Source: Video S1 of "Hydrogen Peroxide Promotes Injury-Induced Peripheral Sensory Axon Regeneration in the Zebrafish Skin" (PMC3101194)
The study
The authors film the peripheral axons of Rohon-Beard (RB) touch-sensing neurons, which branch between the two cell layers of larval zebrafish skin. They compare axon behaviour in the tail fin with and without injury to axons or skin.

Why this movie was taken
It shows the caudal fin of an uninjured larva, with no fin amputation and no laser axotomy, as the reference for the injury movies. The larva is anaesthetised and mounted in agarose. RB axon branches are labelled with GFP (green in the first part). In the second part the image is greyscale and red lines trace the paths of individual axon tips; black borders appear where the image has been shifted. Frames are projections of confocal stacks (3 µm steps, 20x air objective). The matching figure covers 78-90 h post-fertilization, with stacks every 30 min for 12 h. The two parts appear to show the same recording, so time probably restarts. No clock or scale bar is visible in the frames supplied.

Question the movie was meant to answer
How do the axon branches and their tips behave over time in an uninjured fin?

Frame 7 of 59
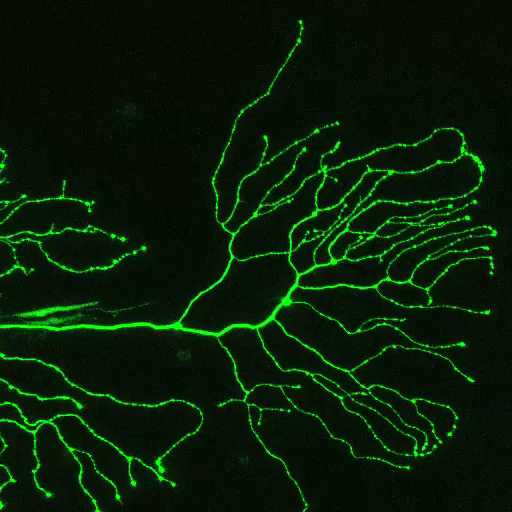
Rohon-Beard neurons give the larva its sense of touch. Their cell bodies lie in the dorsal spinal cord, outside this view, and their peripheral axons run as free endings between the two epithelial layers of the skin, where mechanical stimuli excite them and spikes travel back to the cord to trigger escape. The skin cells around them are unlabelled here; diffuse spindle-shaped profiles beside the trunk do not look axonal and may be GFP-expressing muscle.

In the caudal fin, a thick axon trunk, perhaps several axons bundled together, enters along the body axis and divides repeatedly into thinner branches that fan toward the fin margin. The arbor is already extensive: branches are continuous and finely beaded with varicosities, which probably hold mitochondria and transported cargo, and there is no fragmentation to suggest degeneration. Many distal tips end along a common arc, presumably near the fin edge, and many branches run side by side with gaps between them. In other work, sensory arbors space themselves by mutual repulsion, yet here some branches meet or cross. At the dorsal margin they appear to join in a broad loop, which could also be separate endings lying over one another.

Some tips are swollen, but one time point cannot show whether they are growing, retracting or paused. The recording asks how much tips move without injury, the baseline for judging any injury-induced growth.

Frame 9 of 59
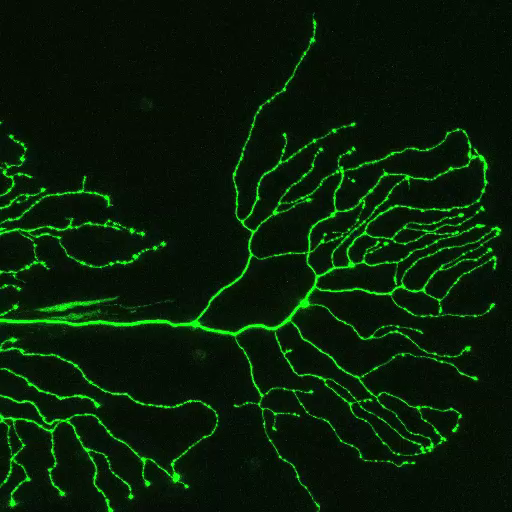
Even without injury, the axons keep adding and testing fine side branches while the main arbor holds its layout. The clearest case is a short twig in the middle of the fan. It lengthens over both steps, about an hour in all if each frame is one stack, and ends at or very near a neighbouring branch, though this projection cannot show whether they touch. New short spurs also appear on a ventral branch and on a dorsal one, while a tiny dorsal spur present at the start is gone one frame later. A longer spur pointing ventrally from a dorsal crossing is reduced to separate beads. This is local sprouting and loss, probably driven by actin protrusions, with microtubules stabilising only some of them.

The trunk and its forks shift toward the fin margin more than the distal tips do, and whole groups of branches move together. That is probably tail drift with compression of the outer fin, perhaps against the agarose, so tip growth must be judged against nearby branch points. By that measure most distal tips have come closer to their forks rather than advanced, though one at the margin has turned dorsally.

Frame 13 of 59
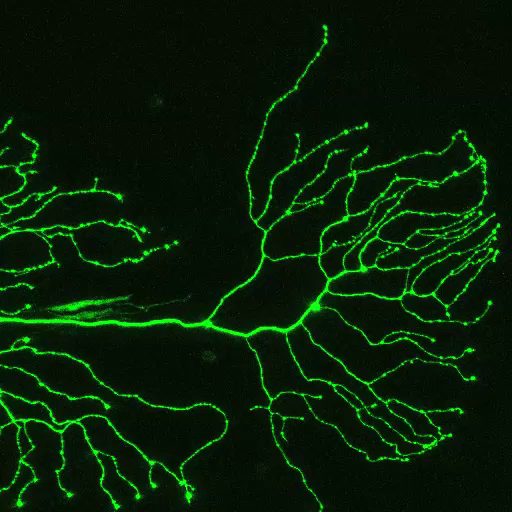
Tip growth and tip loss now run side by side within the arbor, so an uninjured axon is remodelling locally rather than expanding as a whole. Over about two hours, if each frame is one stack, two fine tips in the dorsal half of the fan lengthen relative to nearby forks. One reaches a neighbouring branch and turns toward the next one; the other extends along the branch it ends on, toward the margin. Another dorsal tip loses its swollen end and sends a thin extension distally. Meanwhile the new ventral spur withdraws completely. A ventral terminal that had curled back at the margin also loses most of its recurved end, but leaves detached beads that fade within about an hour. That fits local breakdown of the tip at least as well as retraction.

The mid-fan twig persists where it meets its neighbour. Contact therefore does not always cause withdrawal, perhaps because repulsion here is weak or slow, though projection cannot prove contact. The trunk again shifts distally while many marginal tips hardly move, so tail drift still exceeds most real growth.

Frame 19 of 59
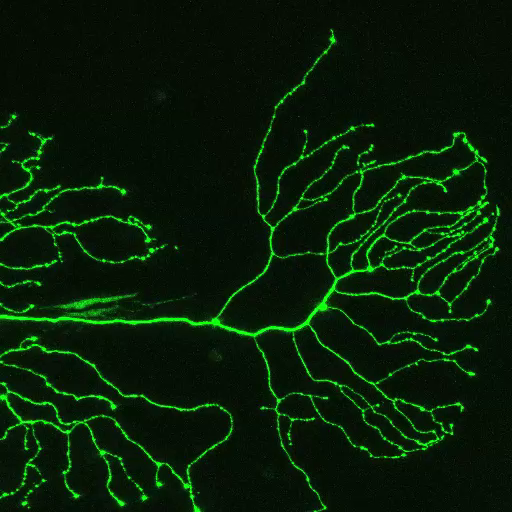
Contacts between branches prove temporary, so the uninjured arbor is still trimming local twigs while keeping its trunk and forks. The mid-fan twig that had spanned two branches lets go of its ventral neighbour and shortens to about half its length, still attached to the more dorsal branch, over about three hours if each frame is one stack. That weakens my suggestion that contact is well tolerated: repulsion may act slowly, or an unstabilised twig may simply have collapsed. The dorsal tip that followed a neighbour now hooks ventrally away from it.

Growth continues elsewhere, most strongly in the anterior ventral arbor, where one ending passes the ending it had met and keeps extending ventrally. A second mid-fan twig lengthens distally until it reaches a neighbour, and a fine spur appears beside a dorsal crossing.

In the more anterior, dorsal arbor, a terminal recedes and leaves an isolated bead where its tip had been. That could be a thread too thin to resolve or a small shed fragment; the parent axon stays continuous. Gains and losses remain confined to terminals and twigs, with no concerted advance.

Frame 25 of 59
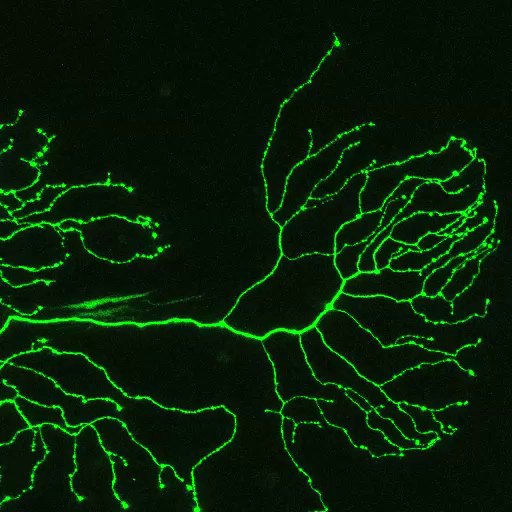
The uninjured arbor is losing some endings outright while others steer and grow, and the trunk and main forks hold. The largest loss is in the anterior ventral arbor. There a long, beaded terminal breaks into separate pieces over about an hour and a half, if each frame is one stack. Its swollen tip stays where it was while the shaft behind it vanishes, and then fades, leaving a short stump and a lone bead. A retracting axon would pull its tip back first, so local fragmentation fits better; the parent branch stays intact. In the dorsal fan, a terminal rising from a crossing, present since the start, becomes beaded along its stalk and disappears within about an hour, while the newer spur beside it persists. A short dorsal twig also begins to break into beads at the end of the interval.

The tip that had hooked ventrally now turns back toward the margin and extends, so that hook was not a lasting avoidance turn. A neighbouring dorsal terminal also lengthens modestly. Such reversals probably reflect local shifts between actin-driven protrusion and loss of microtubule support.

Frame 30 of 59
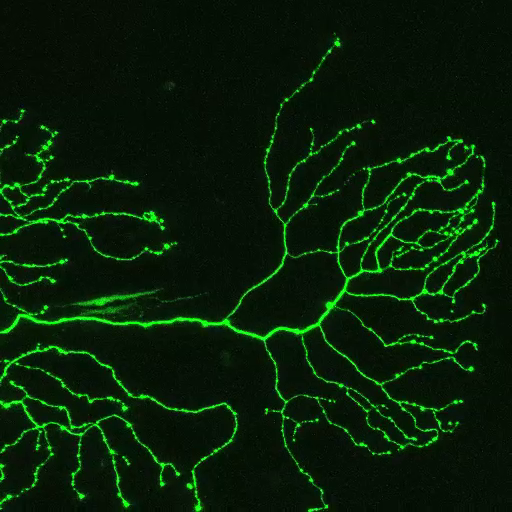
Loss outweighs growth over this interval, yet it still affects only terminals and fine twigs. In the anterior ventral arbor, a terminal that had abutted its neighbour draws further back and leaves its swollen end as a bright bead beside that neighbour, tethered by a faint thread or shed. The lone bead beyond the other ventral stump has disappeared, drawn in or cleared. A small anterior dorsal spur shrinks to a varicosity, and the most ventral fan terminal shortens. In the dorsal fan, the short beaded twig is soon only a stub. The fine twig beside it, which bridged two branches, parts in the middle by frame 28, and the half nearer the crossing then fades to faint beads. The spur at that crossing is also gone by the end.

Other tips steer. At the fan's dorsal edge, the apparent loop proves to be separate endings: one peels off and doubles back into a tight hook, and the ending along the margin no longer reaches its neighbour. A ventral fan tip sends out a thin extension and then withdraws most of it. The trunk and forks remain continuous, which argues against axon-wide degeneration.

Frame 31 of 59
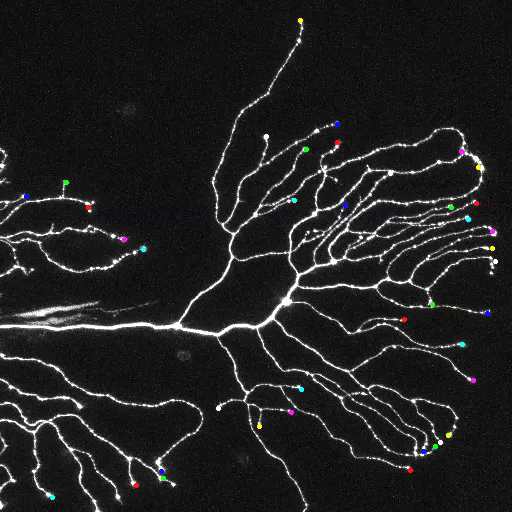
The recording has returned to its start, so the sudden change from the last frame is not overnight regrowth; coloured dots mark tips for tracking. Comparing this early arbor with the late one gives net change: the trunk and main forks are conserved, while small branches turn over. In the dorsal fan, the continuous twig linking two branches had parted and partly faded to beads by the end, its short companion terminal had shrunk to a nub, and both the terminal rising from the dorsal crossing and the spur pointing ventrally from it were lost. A nearby dorsal side branch persisted. In the anterior ventral arbor, two terminals meet here; later one had pulled back while the other extended past, so an encounter need not stop both. This fits local competition between stabilisation and withdrawal, with mutual repulsion possible but untested.

Between start and end, the proximal tree moved almost rigidly toward marginal tips that barely moved, so the distal fan was shortened by tissue deformation, net tip retraction or both.

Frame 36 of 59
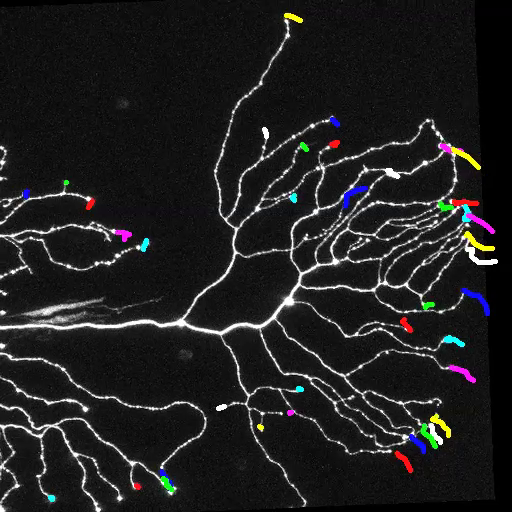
The outer fin is being drawn inward relative to the trunk, carrying embedded axons with it, while only a few terminals remodel. With the trunk now roughly aligned, the marginal tips move back toward the body nearly in unison, fast over the first three steps and then slowly. Their nearest forks shift only about a third as far, and anterior tips barely move. In the dorsal loop, a bend in a shaft travels as far as the free tips beside it, and a bead on another shaft also moves inward, so tip retraction alone cannot explain the motion. Foreshortening from a curling fin edge, skin contraction or compression in agarose are all possible; some tips may retract too.

Real growth stands out against this flow: one mid-fan tip climbs dorsally, then turns toward the margin, and a mid-fan side twig extends ventrally to meet its neighbour. Meanwhile the spur pointing ventrally from the dorsal crossing shrinks to an isolated bead and disappears, and a ventral marginal ending sheds its recurved end as beads, so local gain and loss coexist.

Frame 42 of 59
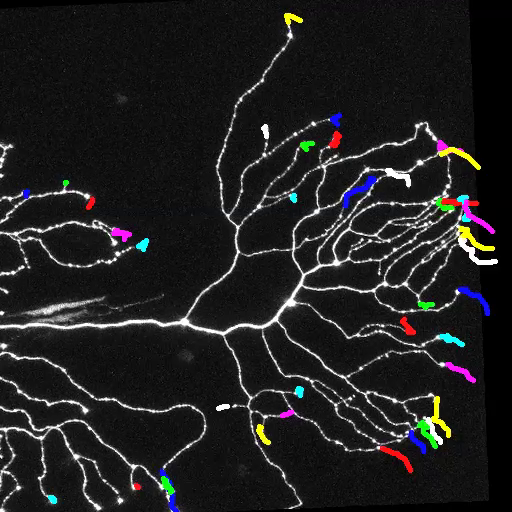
Contact does not stabilise every fine branch: the mid-fan side twig that had just met its ventral neighbour detaches after about two steps and draws back to leave a clear gap. Because the twig remains continuous with its parent, this looks like retraction rather than breakdown. Mutual repulsion or simple loss of cytoskeletal support could explain it.

Nearby, the climbing mid-fan tip advances dorsally over the first two or three steps, then stalls just short of the next branch. Another tip creeps along that branch and turns ventrally late in the interval. A new fine spur grows beside the dorsal crossing, on the opposite side from the one lost earlier. In the anterior ventral arbor, one terminal pushes well beyond the ending it had met, so neighbouring endings do not always block growth. The ventral marginal terminal that shed its recurved end keeps only a short hook.

The inward drift of the outer fan continues, now slowly. The dorsal loop keeps shifting with it, so part of the marginal retreat is still probably tissue deformation.

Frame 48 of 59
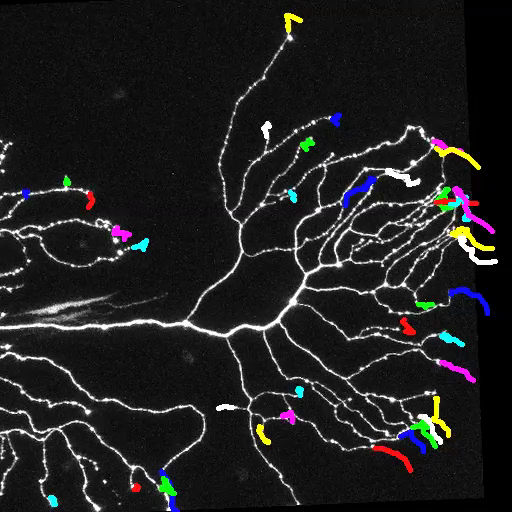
Local turnover continues on a stable arbor, and fine endings seem to be lost in more than one way. In the anterior ventral arbor, a long terminal that was continuous is now a row of separated pieces, while its parent stays continuous. This is the ending that the first pass later showed as a stump with a lone bead. Its outermost bead has not moved from the old tip position, which favours local breakdown over retraction, although a thread too thin to resolve could still join the pieces.

In the dorsal fan, the terminal rising from the crossing collapses between frames 43 and 46, and its tip is no longer tracked; the newer spur beside it persists as a short stump. The detached mid-fan twig shortens further to a stub, while the tip creeping along its neighbour extends and swings back toward the margin. The climbing tip remains stalled.

The marginal tips and dorsal loop keep drifting slowly inward together, again more like tissue deformation than retraction.

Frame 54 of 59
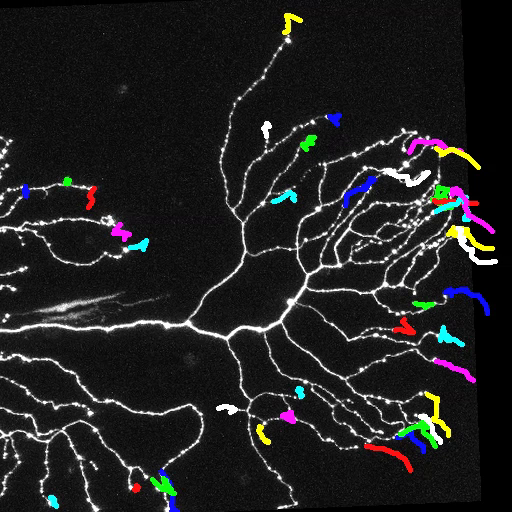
The arbor keeps its trunk and forks while several fine dorsal twigs lose ground. The short companion terminal beside the bridging twig thins, breaks into beads and is only a stub by frame 50; its path is redrawn later, at frame 53, which makes the loss look abrupt. The bridging twig itself parts in the middle by frame 52, and the half nearer the crossing then fades to faint beads, followed by the short spur at that crossing. Cytoskeletal failure with local breakdown is likely for the beaded pieces, though thinning before retraction is not excluded.

At the apex of the dorsal loop, a free ending separates from its neighbour at about frame 50 and doubles back toward the body by frame 53. That is steering or withdrawal of one tip rather than shared tissue drift. By contrast, the tip following a mid-fan neighbour extends toward the margin early, then pauses; the climbing tip remains stalled.

In the anterior ventral arbor, the outer beads of the fragmented terminal vanish, drawn in or cleared, and a nearby ending pulls away from the branch it met, leaving its swollen end behind.

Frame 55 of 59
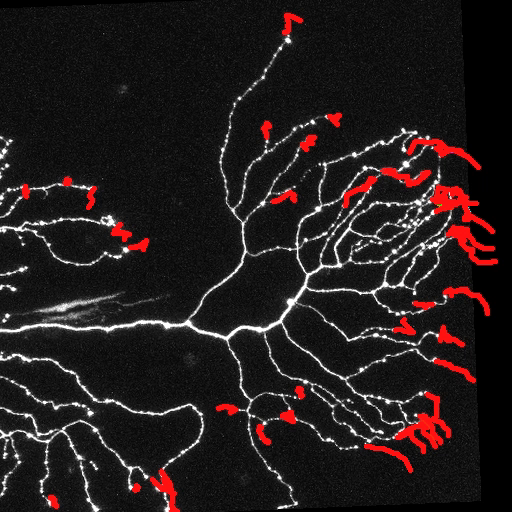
The axons did not change over this step: every branch, bead and gap matches the previous frame, and only the tip paths were redrawn in one style.

The paths sum up most of the recording. Many anterior and dorsal endings traced short, kinked paths that double back, so their tips alternated between small gains and losses with little net travel. This is probably protrusion that microtubules rarely consolidate. The climbing and creeping mid-fan tips made longer, bending paths between neighbours, the best evidence here for real, steered growth. Loss is under-represented: the dorsal terminal that collapsed midway has no path in this final set, and the anterior ventral terminal that fragmented was never tracked.

The longest paths belong to marginal tips, which mostly swept inward along smooth, roughly parallel arcs. Because shafts beside them moved the same way, much of it reflects fin deformation plus perhaps some retraction, so path length overstates their motility. Without injury, then, the arbor remodels at its endings while the trunk and main forks persist, with no coordinated outgrowth.

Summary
Rohon-Beard neurons sense touch through free axon endings spread between the two layers of the fin skin. In this uninjured fin the arbor was already extensive at the start, and it kept its trunk and main forks throughout while its endings and fine twigs turned over. Assuming one 30-min stack per frame, the first pass (frames 7-30) covers about 11.5 h, and the second (frames 31-54) repeats it frame for frame.

Within the first hour short spurs appeared and vanished. By about 3 h some tips grew while others were lost. By about 6 h a mid-fan twig that had met its neighbour had let go and shortened, while one anterior ventral ending had grown past another. From about 7 h losses were more evident, as dorsal and anterior ventral endings became beaded, fragmented or shortened. Actin-driven protrusion that microtubules only sometimes stabilise probably underlies this turnover. Marginal endings also moved toward the body together, covering about 40% of their inward travel in the first 1.5 h and the rest slowly, largely because the fin deformed.

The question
Without injury, tips extend, pause, turn and retract independently, and most make little net progress. The arbor neither grows out together nor degenerates as a whole, though a few endings are lost outright. Frames 31-54 show this best. Short, doubling-back paths mark most anterior and dorsal endings, while two mid-fan tips make longer, steered excursions (frames 36-54). Frame 55 collects the surviving paths. It omits a dorsal terminal lost at frames 43-46, and one anterior ventral terminal that fragmented was never tracked, so the paths understate loss.

The movie answers the question clearly for overall behaviour, but only partly for tip motility. The long marginal paths mix tissue movement with retraction, and 30-min sampling misses faster events. This is one fin, so it cannot show variation between animals, and it cannot by itself show what injury changes.

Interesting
1. Marginal endings move inward relative to the trunk (frames 31-42), and shaft bends and beads that are not tips move with them, while the nearest forks move only about a third as far. In the unaligned first pass the tail slides posteriorly while the margin stays nearly still, so the outer fin is probably squeezed, perhaps against agarose. Active skin contraction is less likely but possible. I am confident of tissue movement, but not of its cause. Imaging a skin membrane marker with the axons, in differently mounted larvae, would separate the causes.

2. Some continuous endings become rows of beads while their parents survive (frames 42-54). In one, the tip bead stayed in place as the shaft behind it vanished, which favours local degeneration over retraction; damaged Rohon-Beard axons are known to bead strongly just before degenerating (PMC12114523). Normal pruning or light damage could trigger it. Faster, higher-resolution imaging with membrane and microtubule labels, lower light doses, and axons protected by WldS expression would help.

3. Encounters end differently: a twig withdraws, a tip follows its neighbour, a terminal passes another, or an ending pulls off and leaves its swollen tip behind. The response may depend on whether branches are sisters, or on their depth in the skin. Contact itself is uncertain in projections, so confidence is low. Labelling individual neurons in different colours and imaging contacts at high resolution would test this.

